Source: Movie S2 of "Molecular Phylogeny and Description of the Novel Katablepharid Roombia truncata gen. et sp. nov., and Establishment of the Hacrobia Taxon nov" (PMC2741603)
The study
The authors isolated a colourless, single-celled, two-flagellated predator from intertidal sand in Nova Scotia, grew it with a diatom as food, and examined its form and feeding by light and scanning electron microscopy and its relationships by gene sequences.

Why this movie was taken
It is part of the description of feeding behaviour, and concerns cells that have fed on the diatom Navicula sp. Live, unlabelled cells were filmed with a camcorder on a compound light microscope and the footage was edited, so cuts or changes of cell or focus are possible. The contrast method is not stated. There is one panel and no fluorescent marker; colour is natural. R. truncata cells are oval to truncated ovate, 12–17 µm long and 9–14 µm wide, with a nucleus in the middle, food vacuoles along the margin and rows of conspicuous ejectisomes on the ventral face. Navicula has a silica shell (frustule) and pigmented contents. No clock or scale bar is seen in the frames checked; playback speed is not stated.

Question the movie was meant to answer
What does an R. truncata cell do with its diatom prey after taking it up?

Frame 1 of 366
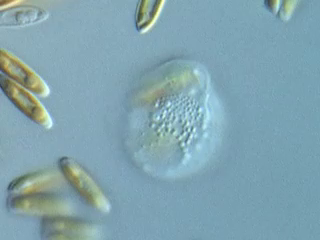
Roombia truncata is a colourless predator that lives on diatoms it swallows whole, and this cell has already fed. Along the cell margin, where food vacuoles normally sit, a broad yellow-green body lies beside a smaller orange-brown one. Their different pigment suggests two meals lying side by side, although one diatom with unevenly altered contents would look similar at this focus. A fainter pigmented patch across the cell is probably another meal, out of focus or partly digested. Together the meals take up much of the predator's width, so the thin cell surface must be flexible enough to stretch around rigid silica shells.

The focus is on the ventral face, where ejectisomes stand out as rows of refractile beads. These are extrusive organelles, coiled ribbons that in related flagellates discharge explosively; here they are packed and apparently undischarged. The sinuous line beside them may be a ventral fold or a flagellum.

Digestive enzymes can reach the diatom's plastids and cytoplasm, but silica resists them, so the predator must eventually deal with the indigestible frustule. The movie asks how. The free diatoms mostly keep full plastids, while one nearby shell has lost its pigment and holds only colourless remnants. It could be discarded prey or simply a dead diatom; this frame cannot say. No expulsion is visible yet.

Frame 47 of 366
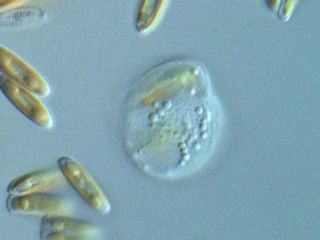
The predator is still holding its meals, and nothing has been expelled. The focal plane moves deeper into a nearly stationary cell, since the free diatoms sharpen at the same time. The packed beads fading from the middle therefore do not show ejectisomes firing; no discharged threads or recoil appear. Those beads lie in the ventral surface, as expected for the conspicuous ejectisome rows, and simply leave focus. Larger, rounder spheres now stand out in curved lines on either side; they lie deeper and may be storage granules, or ejectisome rows seen along the bend of the surface.

The deeper view separates the yellow-green and orange-brown bodies along the cell margin. They are most simply two diatoms in neighbouring vacuoles, with the orange-brown one reduced to a compact remnant and so probably more digested, although digestion itself is too slow to follow here. The pigmented patch across the cell is granular and diffuse, but it is still out of focus, so its state cannot be judged yet. The sinuous line stays in place without beating before fading, so it is a surface fold or a flagellum held still against the cell.

The pigment-free shell nearby now shows the cross-striations of a frustule, but its origin remains unknown.

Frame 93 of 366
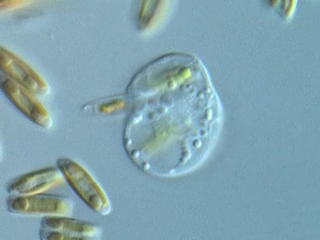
The predator is now expelling a spent diatom shell. Through most of this interval the orange-brown remnant barely shifted. Then the cell margin beside it notched inward, and the frustule slid out lengthwise, tip first, carrying the remnant with it. The slide occupies only about the last 15 frames, steady at first and fastest midway. A large part now projects from the cell, and the rest is probably still inside.

The shell is nearly clear around one compact remnant, as expected if enzymes had removed most of the contents and left degraded plastid. The margin pinches in around the exit, with no visible leakage or collapse, which argues against rupture. The food vacuole has probably fused with the surface membrane to open a path. Contraction of the cortex could supply the push, but the frames do not show the force.

The yellow-green body beside it stays behind, so the two are separate meals, each apparently in its own vacuole and released independently.

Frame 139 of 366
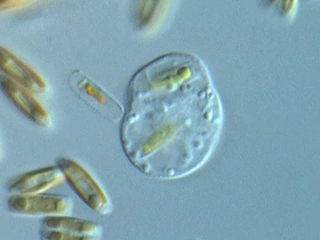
The predator has completed the expulsion, and its surface is closing smoothly behind the shell. Early in the interval the frustule slid the last stretch and then swung through about 40 degrees within two or three frames, as if the exit stopped gripping its near end; after that it hardly moved. Its whole outline, including the rounded end that left last, now lies outside the cell, still touching or almost touching the exit site. A sticky or membranous link could hold it there, but a shell simply resting in still water would look the same.

The shell left apparently intact, with its orange-brown residue inside, so the cell voids silica and undigested pigment as one package. This fits enzymes having worked through the shell's pores and seams without crushing it, though the movie does not show their route. The notch has become shallower and nothing leaks, consistent with membrane resealing and the cortex relaxing.

Two yellow-green meals remain inside. As focus shifts, the one across the cell, diffuse until now, proves rod-shaped with a straight edge, so it is probably another diatom still in its frustule, of unknown age.

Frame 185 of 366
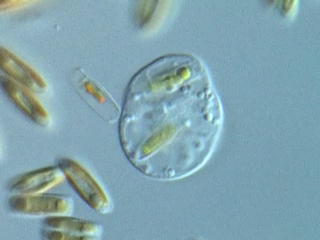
Roombia is recovering its rounded shape after voiding the shell, and it starts no second expulsion. The notch at the exit site fills out gradually until that flank is almost evenly convex. This slow rounding fits a resealed surface and a relaxing cortex. The cell neither leaks nor collapses.

The empty frustule still meets the margin at its near end. It turns by only a few degrees and keeps its width, while its far end grows fainter, so it is probably tipping slightly out of focus and not rolling. Its near end shifts as the flank bulges outward, so the cell may be nudging it; this does not separate adhesion from simple contact.

Both retained meals keep their places. One has shrunken, globular contents with clear space and a thin boundary around them, either frustule or vacuole membrane; the other's contents look more solid. They probably represent different stages of digestion. Both are greener than the golden-brown free Navicula, as expected if fucoxanthin–protein complexes break down before chlorophyll is lost, though the movie cannot test that.

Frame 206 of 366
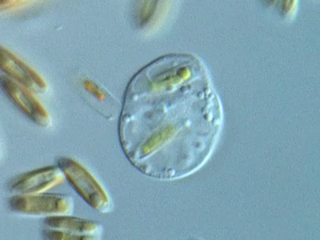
Roombia has finished with this shell but has not visibly parted from it. The frustule's outline fades gradually, first at the far end and then at the rounded end against the old exit site, so contact there can no longer be judged. The upper edge of the shell can still be followed almost to the margin, and no clear gap opens. The shell fades while the cell and free diatoms stay equally sharp, so the frustule itself is probably tipping out of the focal plane. Its pigment residue keeps its size and nearly its position, which fits a small tilt better than a roll or a departure.

The margin is not drawn out toward the shell and no strand is visible between them, so nothing here supports a sticky or membranous link, although a thin or out-of-focus one could be missed. So little movement needs no active push: settling or slight water movement would do.

The cell keeps its rounded outline and both greener meals stay in place, with no sign of a second expulsion. The vacuoles therefore still appear to empty one at a time.

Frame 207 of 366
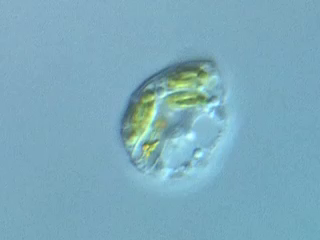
The movie now cuts to what is almost certainly another Roombia, so the differences from the last frame are not changes in one cell. This predator is more heavily loaded. At least three elongated yellow-green meals crowd one side, two of them lying nearly parallel, and their pigment still forms long bands like diatom plastids. That probably makes them less digested than the shrunken globular contents in the first cell.

Near them lies a compact golden-brown clump, with a fainter orange patch beside it. The clump resembles the residue inside the voided shell, so it may mark a nearly spent meal, although its frustule is not clearly outlined. The cell therefore seems to hold meals at several stages, as expected if each vacuole digests independently.

Large, clear, rounded spaces fill the opposite side. They are probably fluid-filled vacuoles, but whether they once held food is unknown. No shell is leaving yet.

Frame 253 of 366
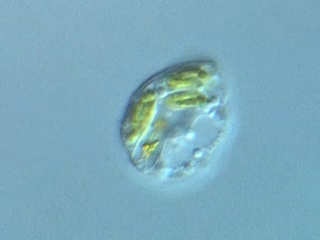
This Roombia is holding all its meals, and no shell has started to leave. The three yellow-green diatoms, the golden-brown clump and the fainter orange patch keep their places relative to one another, so I see no transport of a vacuole toward the surface. Slight changes in sharpness come and go with focus. The margin nearest the clump may be a little flatter by the end, but the change is too small to call the start of an exit.

The clump lies between pale lines running toward that margin, with the orange patch roughly in line behind it. They could be the two collapsed plastids of one spent Navicula, a genus that typically has two, rather than separate meals, though the frustule is still not fully outlined.

The large clear spaces neither fill nor empty, which gives no sign of contractile-vacuole pumping here. Their stability fits storage or emptied food vacuoles, but does not distinguish them.

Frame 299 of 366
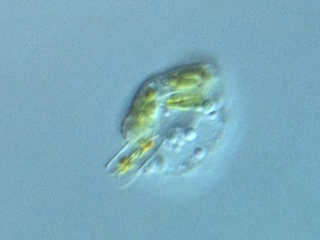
This second Roombia is now expelling a spent Navicula, so emptying a vacuole with its shell whole is not peculiar to the first cell. Little moves at first. Then the nearby margin bulges and the frustule breaks through, slowly to begin with and much faster near the end, swinging outward as it slides lengthwise. About half now projects. A start like this would fit membrane fusion and a tight exit holding the shell back until cortical pressure, or tension in the stretched surface, drives it out; the force itself is not visible.

The golden-brown clump and orange patch travel together between the same clear walls, joined by a thin strand. This confirms one meal, with its two plastids probably collapsed into residue.

The cell surface indents beside the shell without visible leakage. The three greener diatoms stay inside, although the nearest shifts slightly and blurs, probably displaced as the shell swings. The cell again releases the most degraded meal, which suggests that vacuoles discharge when digestion is finished.

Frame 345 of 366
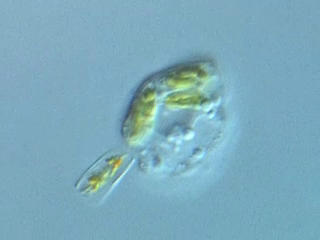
The second Roombia has now pushed its spent Navicula almost completely, perhaps fully, outside, with the surface drawing together behind it. The frustule keeps sliding lengthwise through the first half of the interval, then slows to a creep with its near end still at the exit. At this scale water stops a particle almost at once when pushing ends, so the slowdown suggests that the cell's squeeze faded as the last part of the shell cleared the opening. The later creep could be a weak remaining push or drift.

The neighbouring green meal sharpens and its rounded end becomes distinct at the exit site, probably because the shell no longer overlaps or displaces it. The clear spaces and granules hold their places and no cytoplasm spills, which fits a vacuole membrane joined to the surface and resealing, though the margin there is too faint to show closure.

The shell leaves with both residue clumps and their connecting strand inside, so Roombia again discards undigested pigment with the silica. The other three meals remain.

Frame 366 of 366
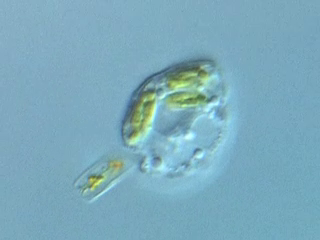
Roombia has ended its push on the spent shell and is keeping its three remaining meals. The frustule hardly moves and the cell keeps its shape, so expulsion is essentially over. Focus shifts gradually: the retained diatoms sharpen while the shell's near end and its residue strand blur. The shell therefore probably lies tilted, and the faded strand need not have broken. That blur also hides whether the shell has fully cleared the exit or still touches it. The surface there shows no spill or collapse, consistent with a sealed membrane.

The sharper view shows the meal beside the exit as two long pigmented bands flanking a paler midline, as expected for Navicula's paired plastids before they collapse. Lying next to the exit did not cause it to be released. This supports control by each vacuole's digestive state rather than position alone, though two expulsions cannot prove it. In both cells, Roombia digested the diatom inside and voided the shell whole, with its pigment residue.

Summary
Roombia truncata holds Navicula inside food vacuoles, takes what it can from the contents and voids the silica shell with its pigment residue. Ingestion and most of digestion lie outside the movie.

The first cell carries at least three meals and stays nearly still through frame 47. From about frame 78 its margin notches and a nearly clear frustule slides out lengthwise; by about frame 97 it has come free enough to swing abruptly aside. The whole shell is outside by frame 139 and the flank rounds out by 185. By 206 the shell is fading out of focus beside the exit, so whether it has parted from the cell cannot be told. Two greener meals remain.

At frame 207 the movie cuts to what is almost certainly another cell. It holds its meals through frame 253, then by 299 has pushed a spent shell about halfway out, slowly at first and then faster. The shell is almost or fully outside by 345 and barely moves by 366, while three green meals stay behind.

Neither cell visibly leaks or collapses. The vacuole therefore probably fuses with the surface membrane, which then reseals. Cortical contraction or surface tension could drive the exit, but the force is not visible.

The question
The movie answers the final step clearly: after feeding, Roombia expels the diatom's frustule, apparently whole, with shrunken residue inside, orange-brown in the first cell and more golden in the second. Frames 78 to 139 show this in the first cell and frames 253 to 345 in the second. Frame 139 gives the best view of a complete voided shell, and frame 299 catches one midway through its exit.

The movie answers the digestive step only partly. Retained meals range from paired pigmented bands (frame 366) to shrunken globular contents (frame 139), and the voided shells are nearly empty. That implies digestion within the shell, but no single meal is followed from uptake to discharge, so its duration and chemistry remain unknown.

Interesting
1. Both cells released their most degraded-looking meal and kept greener ones, even one beside the exit. Each vacuole may signal when its digestion is finished. I am moderately confident of the pattern, but two events cannot establish the cause. Timed feeding with many expulsions scored, plus vacuolar pH dyes, would test it.

2. Free Navicula are golden-brown, retained meals greener, and voided residue golden to orange-brown. Fucoxanthin–protein complexes may break down first, then chlorophyll, leaving carotenoids or chlorophyll derivatives. Other katablepharids, apparently Roombia's relatives, turn the chlorophyll of their algal prey into nonfluorescent, less phototoxic products (PMC6775998), so Roombia may do the same. The colour difference is clear, its order inferred and its chemistry a guess. Microspectroscopy of single vacuoles and pigment chromatography of voided shells could test it.

3. Both shells left lengthwise through the flank, gathered speed partway and then slowed; the first also swung abruptly as its near end came free. The first took about 20 frames and the second about 50, so exit speed varies if both clips play at the same rate. This could reflect a tight opening followed by cortical squeeze. Confidence is moderate for the motion and low for the mechanism, since playback speed is unknown. High-speed imaging with a membrane dye and actin or myosin inhibitors would help; mapping exits against the flagella would show whether the site is fixed.

